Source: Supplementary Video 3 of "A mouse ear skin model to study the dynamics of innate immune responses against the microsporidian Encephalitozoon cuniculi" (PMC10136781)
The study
The authors inject fluorescently labelled spores of E. cuniculi, an obligate intracellular fungus-related parasite, into the ear skin of living, anaesthetised mice and use intravital confocal imaging to study innate immune cells and the fate of the parasites.

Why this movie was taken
It is one of the early recordings at a spore injection site. The mouse is a LysM-EGFP transgenic, in which phagocytes (mainly neutrophils and monocytes/macrophages) express EGFP (green). Spores were stained before injection with Calcofluor White, which binds chitin in the spore wall; the paper describes this signal as blue, but here it appears to be shown in magenta. Overlap of the two signals looks whitish. Skin and hair follicles can autofluoresce. Single panel; each frame is an average projection of a z-stack. The printed clock runs from 03:40 to 04:00 (h:min after injection). The caption gives 24 s between stacks, but 24 frames over 20 min suggests about 52 s per frame. Scale bar 50 µm.

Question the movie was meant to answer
How do the green phagocytes move and behave in relation to the spores at the injection site over this period?

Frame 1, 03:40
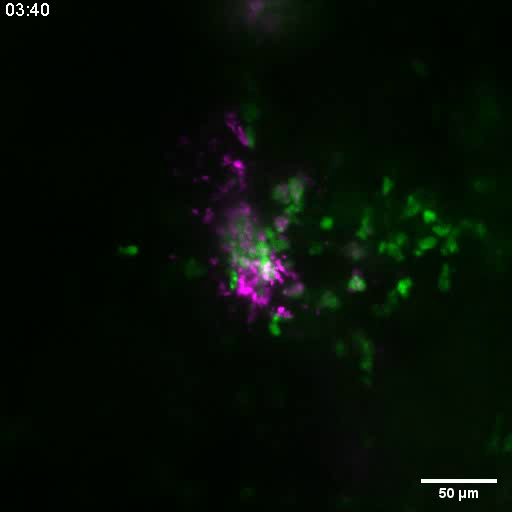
The system is living mouse ear dermis about 3 h 40 min after injection of *E. cuniculi*, whose spores (about 2 µm) have a chitin-rich wall that takes up Calcofluor White. The parasite needs a host cell: a spore normally fires a polar tube to inject its contents, or is engulfed and may survive inside. Against it come LysM-EGFP phagocytes. In other skin injuries and infections, neutrophils leave dermal venules within hours, drawn by damage signals and chemoattractants, and often swarm; the needle wound alone can also recruit them. The recording probes whether these cells home to the spores, stay, engulf them or carry them off.

Recruitment is already under way. Spores form a dense, irregular deposit with a trailing streak, roughly 150 µm long, and phagocytes crowd its core, where the two signals overlap. More phagocytes, some rounded and others elongated as crawling cells often are, lie scattered 70–150 µm away, almost all on one flank, perhaps nearer the vessel they left or the needle track. One cell about 65 µm from the core carries both signals, so it may have taken up spores, but projection through depth could also stack a cell over a spore. Direction of travel cannot be read from one frame.

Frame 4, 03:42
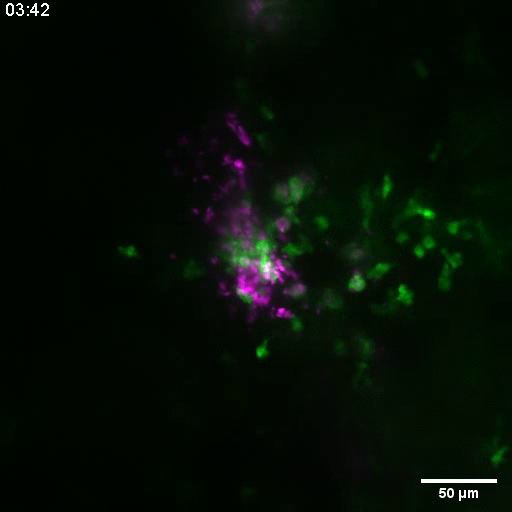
The phagocytes are actively crawling at about 5–8 µm/min, but in mixed directions, so this is local patrolling around the deposit more than a one-way stream. One cell from the flank group crawls about 15 µm inward and comes up beside the double-signal cell, still advancing, and another slides from the core's margin onto the dense spores. A third leaves the lower edge, about 20 µm in under 3 min, rounded in front with a thin trailing tail, probably a uropod retracted by actomyosin. It takes no visible spores with it. Such speed and shape changes fit neutrophils, though LysM-EGFP cannot separate them from monocytes.

The spore deposit keeps its outline, so contact has not yet meant bulk removal. The double-signal cell and the rounded, mixed-signal bodies beside the core stay put. Lasting overlap in the former makes chance passage over a spore less likely; it may be a spore-laden phagocyte that has stopped, but fixed autofluorescence or stacking in depth remains possible.

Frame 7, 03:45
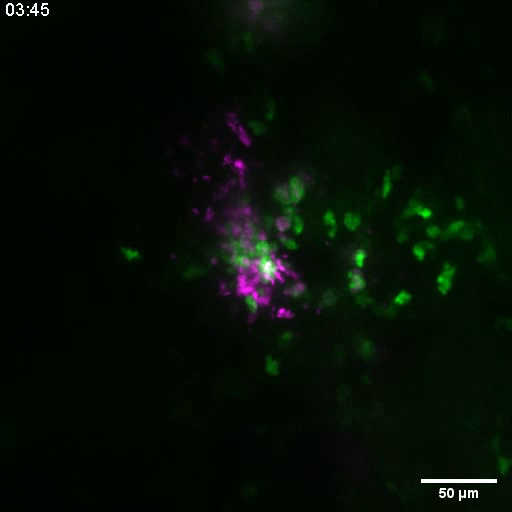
The phagocytes keep searching the tissue around the deposit, each reorienting on its own, with no coordinated swarm yet. One elongated cell on the flank crawls about 15 µm inward, then shortens and rounds up; a neighbour shifts slightly toward it, so the two end about 15 µm apart. Two cells below the core move 10–12 µm, one straight outward after losing its tail and the other mostly sideways, and a faint cell passes beyond the tip of the spore streak at about 10 µm/min. Mixed headings suggest that attractant gradients are weak, or that competing cues come from spores, wounded tissue and other phagocytes.

The phagocyte that had come up beside the double-signal cell slides across it, and EGFP there rises by about a quarter and then falls back. A bright phagocyte is left on an adjacent side, either the same cell or one rising from another depth. The double-signal cell keeps its spore signal, so no handover is visible. The core also keeps its spores and overlap: phagocytes stay there without dispersing the deposit.

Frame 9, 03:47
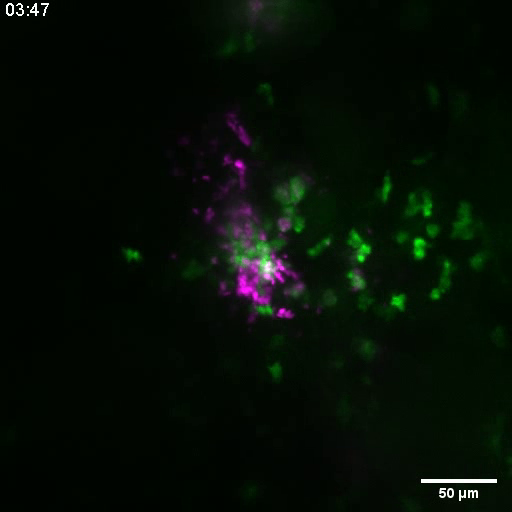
The pair of phagocytes that had drawn together on the flank now splits up, so their closeness was a passing encounter and not the start of a cluster. One stretches out and crawls about 17 µm toward the core at roughly 10 µm/min. Its path takes it over a tiny isolated Calcofluor White-positive speck, probably one or a few spores. The speck stays where it was while the cell slides across it, so there is overlap but no visible pickup; the cell may simply lie at another depth. Its partner moves about 11 µm to touch the bright phagocyte beside the double-signal cell, perhaps drawn by signals from that cell or its neighbour.

Nearer the core, one phagocyte fades into the deposit's margin and another reshapes along its lower edge, yet a faint cell keeps moving away past the streak's tip. Inward movement is therefore local. The deposit and the double-signal cell hold their places, which still favours phagocyte contact and retention over spore dispersal.

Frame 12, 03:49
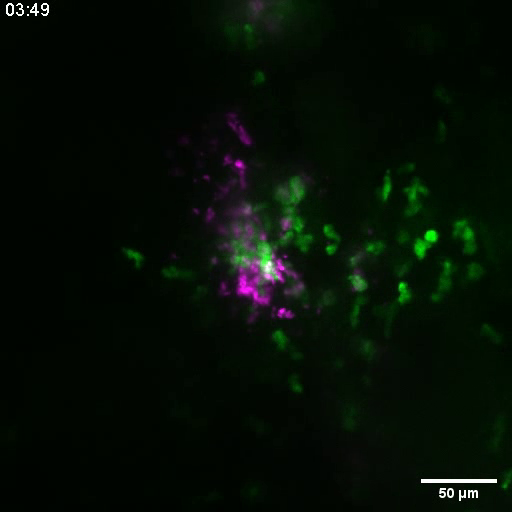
Phagocyte traffic now runs both ways at the spore deposit, so cells are turning over at its margin and not simply accumulating. The elongated flank cell crawls another 10 µm or so inward and joins the cells beside the core. The speck it crossed stays behind, confirming no visible pickup. A second phagocyte, from the pair near the double-signal cell, follows much the same path for about 15 µm, and its partner drifts the other way. Following in file could reflect a shared attractant, a signal from the leader or an easier track through the collagen.

Meanwhile, a phagocyte leaves the core's lower edge, moving about 22 µm at roughly 8 µm/min with no detectable Calcofluor White signal. Contact with the deposit therefore need not lead to arrest or visible uptake. Others below it and beyond the streak's tip also keep moving away. The deposit and double-signal cell remain in place, so any spores already engulfed are being held locally, not visibly carried off.

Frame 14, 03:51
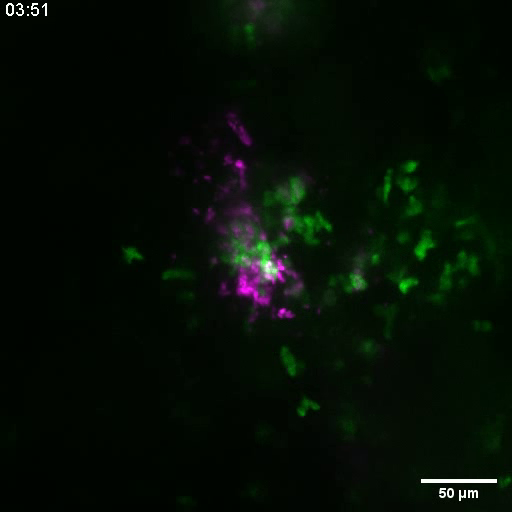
The phagocytes keep exchanging between the deposit's margin and the surrounding dermis, and inward recruitment looks strongest along one path. The follower crawls about 12 µm further and meets the earlier arrival beside the core. That makes a shared attractant or an easy track through the matrix more likely, though the group is still too small to call a swarm.

Below the core, two phagocytes travel outward in near file, 15–17 µm at roughly 8–10 µm/min. The nearer one stretches out and the other ends with a forked shape, probably competing actin-driven protrusions as it chooses a direction. Neither carries visible spores. The cell beyond the streak's tip fades in place, so it has probably left the imaged depth.

An elongated cell below the double-signal cell disappears as phagocyte signal builds beside that cell, perhaps because it crawled there. The double-signal cell stays put with its spore signal, and the deposit is unchanged: local retention without visible clearance.

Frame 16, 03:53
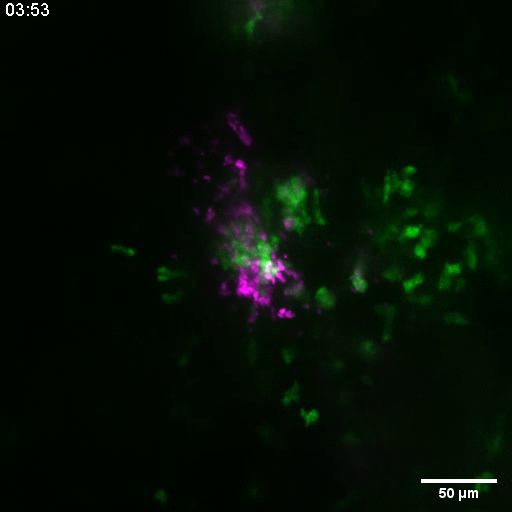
The phagocytes are gathering on the mixed-signal bodies at one side of the core while others keep leaving, so turnover continues without a converging swarm. A phagocyte from the deposit side crawls onto the body farthest from the core, where EGFP rises by about a third without added spore signal, so this looks like overlap and not uptake. The two earlier arrivals press against the nearer body, and a cell there stretches into a thin strand, perhaps squeezing along the matrix or the group's edge.

The phagocytes beside the double-signal cell move off. Faint cells between it and the core give way to one rounded cell about 25 µm away, over a faint fixed body there, probably one of them, having paused or come into focus. The double-signal cell keeps both signals without these neighbours, which favours a stationary, spore-laden phagocyte over chance stacking.

Below the core, the stretched cell crawls outward about 20 µm (roughly 12 µm/min) and closes on the slower leader; a fainter third lies behind. Opposite the flank, phagocytes also shift outward. None visibly carries spores, and the deposit is unchanged. On the flank, a large body resolves into separate cells, more likely parting neighbours than division, since neutrophils are post-mitotic.

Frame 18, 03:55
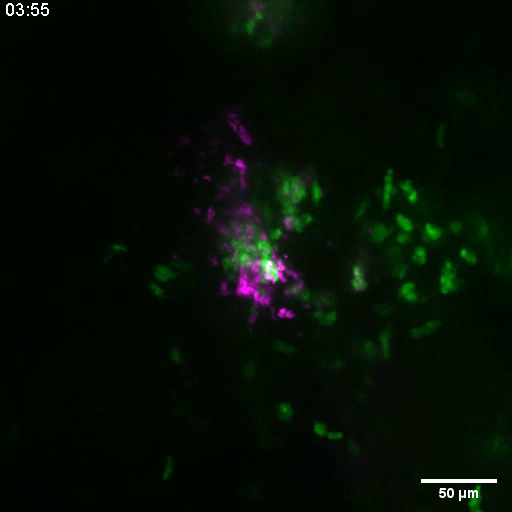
The phagocytes still move as individuals, and the gathering beside the core thins out: EGFP-bright area on that margin falls by about half, so the arrivals there were not the start of a lasting cluster. The thin strand pulls back into a compact cell, and signal over the far mixed-signal body begins to fade. The two cells in file below the core also separate. The leader crawls about 15 µm further out and draws into a dumbbell shape, perhaps squeezing through a gap in the collagen, while the follower turns aside. That weakens any leader-follower signal; they may simply have shared a track for a while. The rounded cell near the core also moves off by about 13 µm, without obvious spores.

Other cells head inward: one at the outer flank and one far below each cover about 20 µm toward the deposit, at roughly 10 µm/min. Meanwhile a cell crawls away from the flank's outer edge.

The double-signal cell reshapes slightly but holds its place and its spore signal, as would a spore-laden phagocyte that is alive but not migrating. The deposit is unchanged: exchange continues without visible clearance.

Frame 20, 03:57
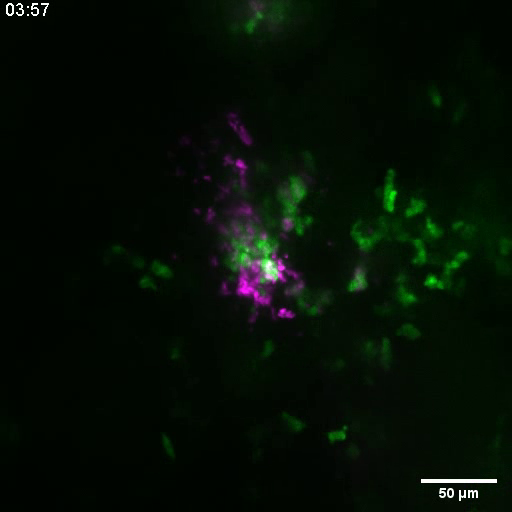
The phagocytes still crawl independently, but more of them now touch in the flank group. One moves about 18 µm (roughly 10 µm/min) to lie along an elongated cell that stays put. Above the double-signal cell, another shifts some 10 µm coreward and meets a faint strand-like neighbour, forming a curved outline. Local signals such as LTB4 help neutrophils cluster in other tissues (PMC7372224), but earlier pairs here soon separated, and overlap in depth could mimic contact.

The rounded cell that had moved off beside the core reverses and crawls about 14 µm back toward it, so leaving need not be final. EGFP over the far mixed-signal body returns to its earlier level, so the phagocyte that climbed onto it has left or sunk from focus. Farther out, the dumbbell-shaped cell pulls itself compact, supporting passage through a tight gap. The follower I said had turned aside crawls outward again, so that turn was brief.

The double-signal cell spreads its EGFP-rich body to one side while Calcofluor White signal stays mostly at the other, possibly spores held at one pole or just beside it. The deposit remains without visible clearance.

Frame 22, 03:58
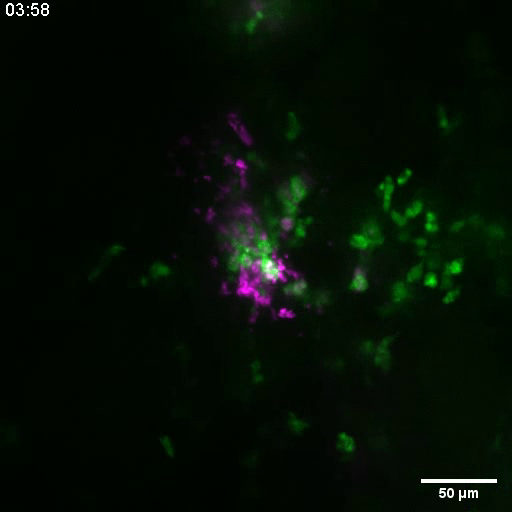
The phagocytes' contacts on the flank dissolve again, so they were brief encounters and not the seed of a swarm. The phagocyte I described lying along a stationary elongated cell slides off its far side, ending about 15 µm away (roughly 9 µm/min). The curved outline above the double-signal cell also resolves into one compact, bright phagocyte and a fainter neighbour. Elsewhere in the group, one cell draws into a thin strand and shifts, probably squeezing through matrix, while a close pair parts.

Exchange at the core continues. The phagocyte that had turned back toward the core crawls another 14 µm or so, onto a body with spore signal, and overlap strengthens there; its reversal has led to spore contact, perhaps early engagement, but uptake is unproven. Below, the fainter third cell heads outward about 18 µm. Another appears beside the spore streak, moving away without visible spores.

The double-signal cell rounds up but does not migrate, and the deposit keeps its outline: vigorous local searching, still no visible clearance.

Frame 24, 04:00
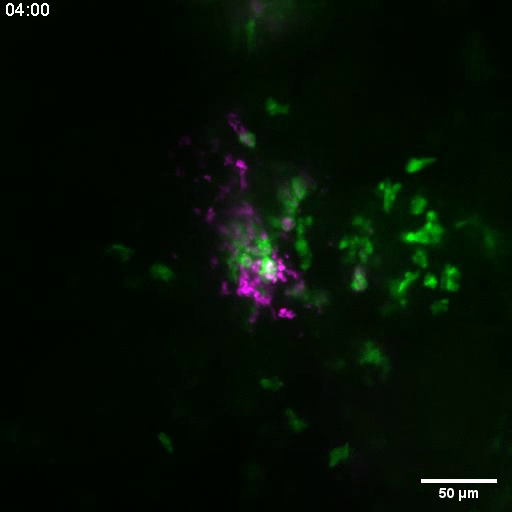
The phagocytes are still sampling spores case by case, and one now makes the clearest new contact. A cell beside the spore streak crawls about 13 µm (roughly 8 µm/min) onto its near end, where both signals coincide inside a rounded EGFP outline. The streak's Calcofluor White signal keeps its length and brightness under the cell, so spores have not visibly been moved or removed. This is contact, or passage at another depth; engulfment may follow but is not shown. A neighbour crawls about 16 µm past without engaging.

The overlap I flagged beside the core did not last: EGFP shifts away while the Calcofluor White signal stays, so that was probably contact without uptake. The departing phagocyte seems to join a cell stretched along the core's flank.

On the outer flank, EGFP-bright area rises by more than a third while the core's signal barely changes, so phagocytes are arriving or rising into focus there, and two or three crowd together. Earlier contacts soon dissolved, so this is not yet a swarm. Others still crawl outward below the core. The double-signal cell stays put with its spore signal, and most of the deposit remains after 20 minutes: active local contact, no bulk clearance.

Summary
LysM-EGFP phagocytes search the dermis as individual amoeboid cells, probably guided by competing cues from spores and needle-damaged tissue. At 03:40 some already overlap a dense spore deposit, roughly 140 µm long, and many others occupy one flank. The more active cells crawl at about 5–12 µm/min, stretching, rounding and turning. Some move inward and gather beside the core, most densely around 03:51, but that group thins out by 03:55, while other cells leave, especially below, without visible spores. Pairs and small groups on the flank mostly dissolve within minutes, so no sustained swarm appears, although phagocyte signal on the flank rises by more than a third between 03:58 and 04:00. Several mixed-signal bodies, including the double-signal cell about 60 µm from the core, barely move throughout. They may be spore-laden phagocytes, although autofluorescence or depth overlap remains possible. One cell turns back at 03:57, overlaps a body beside the core at 03:58 and has moved off it by 04:00. At 04:00 another lies over the end of the spore streak, whose Calcofluor White signal is unchanged. The deposit keeps its outline, and its signal falls only gradually, as bleaching would cause: local contact without bulk clearance.

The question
The movie answers this partly. Movement is clear: phagocytes crawl in mixed directions, about as many tracked cells ending nearer the deposit as farther away, and EGFP in the core shows no net gain. The frames from 03:47 to 03:57 show the exchange best. Contact is common but often leaves no visible pickup, as when a cell crosses an isolated speck at 03:47. The lasting double-signal cell (03:40–04:00) is the best candidate for uptake; the streak contact at 04:00 shows contact only, and depth averaging prevents proof. The movie cannot separate neutrophils from monocytes or macrophages, show recruitment before 03:40, or reveal spore viability. The paper's PBS control, at 03:50–04:10, also shows crawling phagocytes gathered in patches, so recruitment and local crowding here cannot be credited to spores alone.

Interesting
1. Motile cells are mostly EGFP-only, whereas double-signal bodies stay put. Spore uptake may halt migration, or resident macrophages may take up the spores. However, an elongated EGFP-only cell on the flank also stays near one spot, and one rounded cell in the PBS control holds still for 20 minutes, so arrest alone does not indicate uptake. The contrast is fairly sure; its cause is not. Z-resolved tracking with Ly6G and macrophage markers, comparing speed before and after uptake, would test this.

2. Phagocytes cross or touch spores without visible removal: over a speck at 03:47, on bodies beside the core at 03:53 and 03:58, and at the streak's end at 04:00. Uptake may depend on opsonins, spore state or the phagocyte, or simply need longer contact. Confidence is low, since cells may pass at another depth. Following contacts in 3D with native, opsonised and heat-killed spores, plus complement-deficient mice, would test it.

3. Phagocytes remain concentrated on one flank despite vigorous motility. A nearby venule, the needle track or collagen architecture may shape this pattern. Uneven patches also form after PBS, and phagocytes favour one side of the deposit in another spore recording from the study (04:15), which suggests that tissue layout matters. The asymmetry is clear within this field; the explanation is a guess. Labelling vessels, imaging collagen by second-harmonic generation, and comparing inert beads with spores would separate these causes.

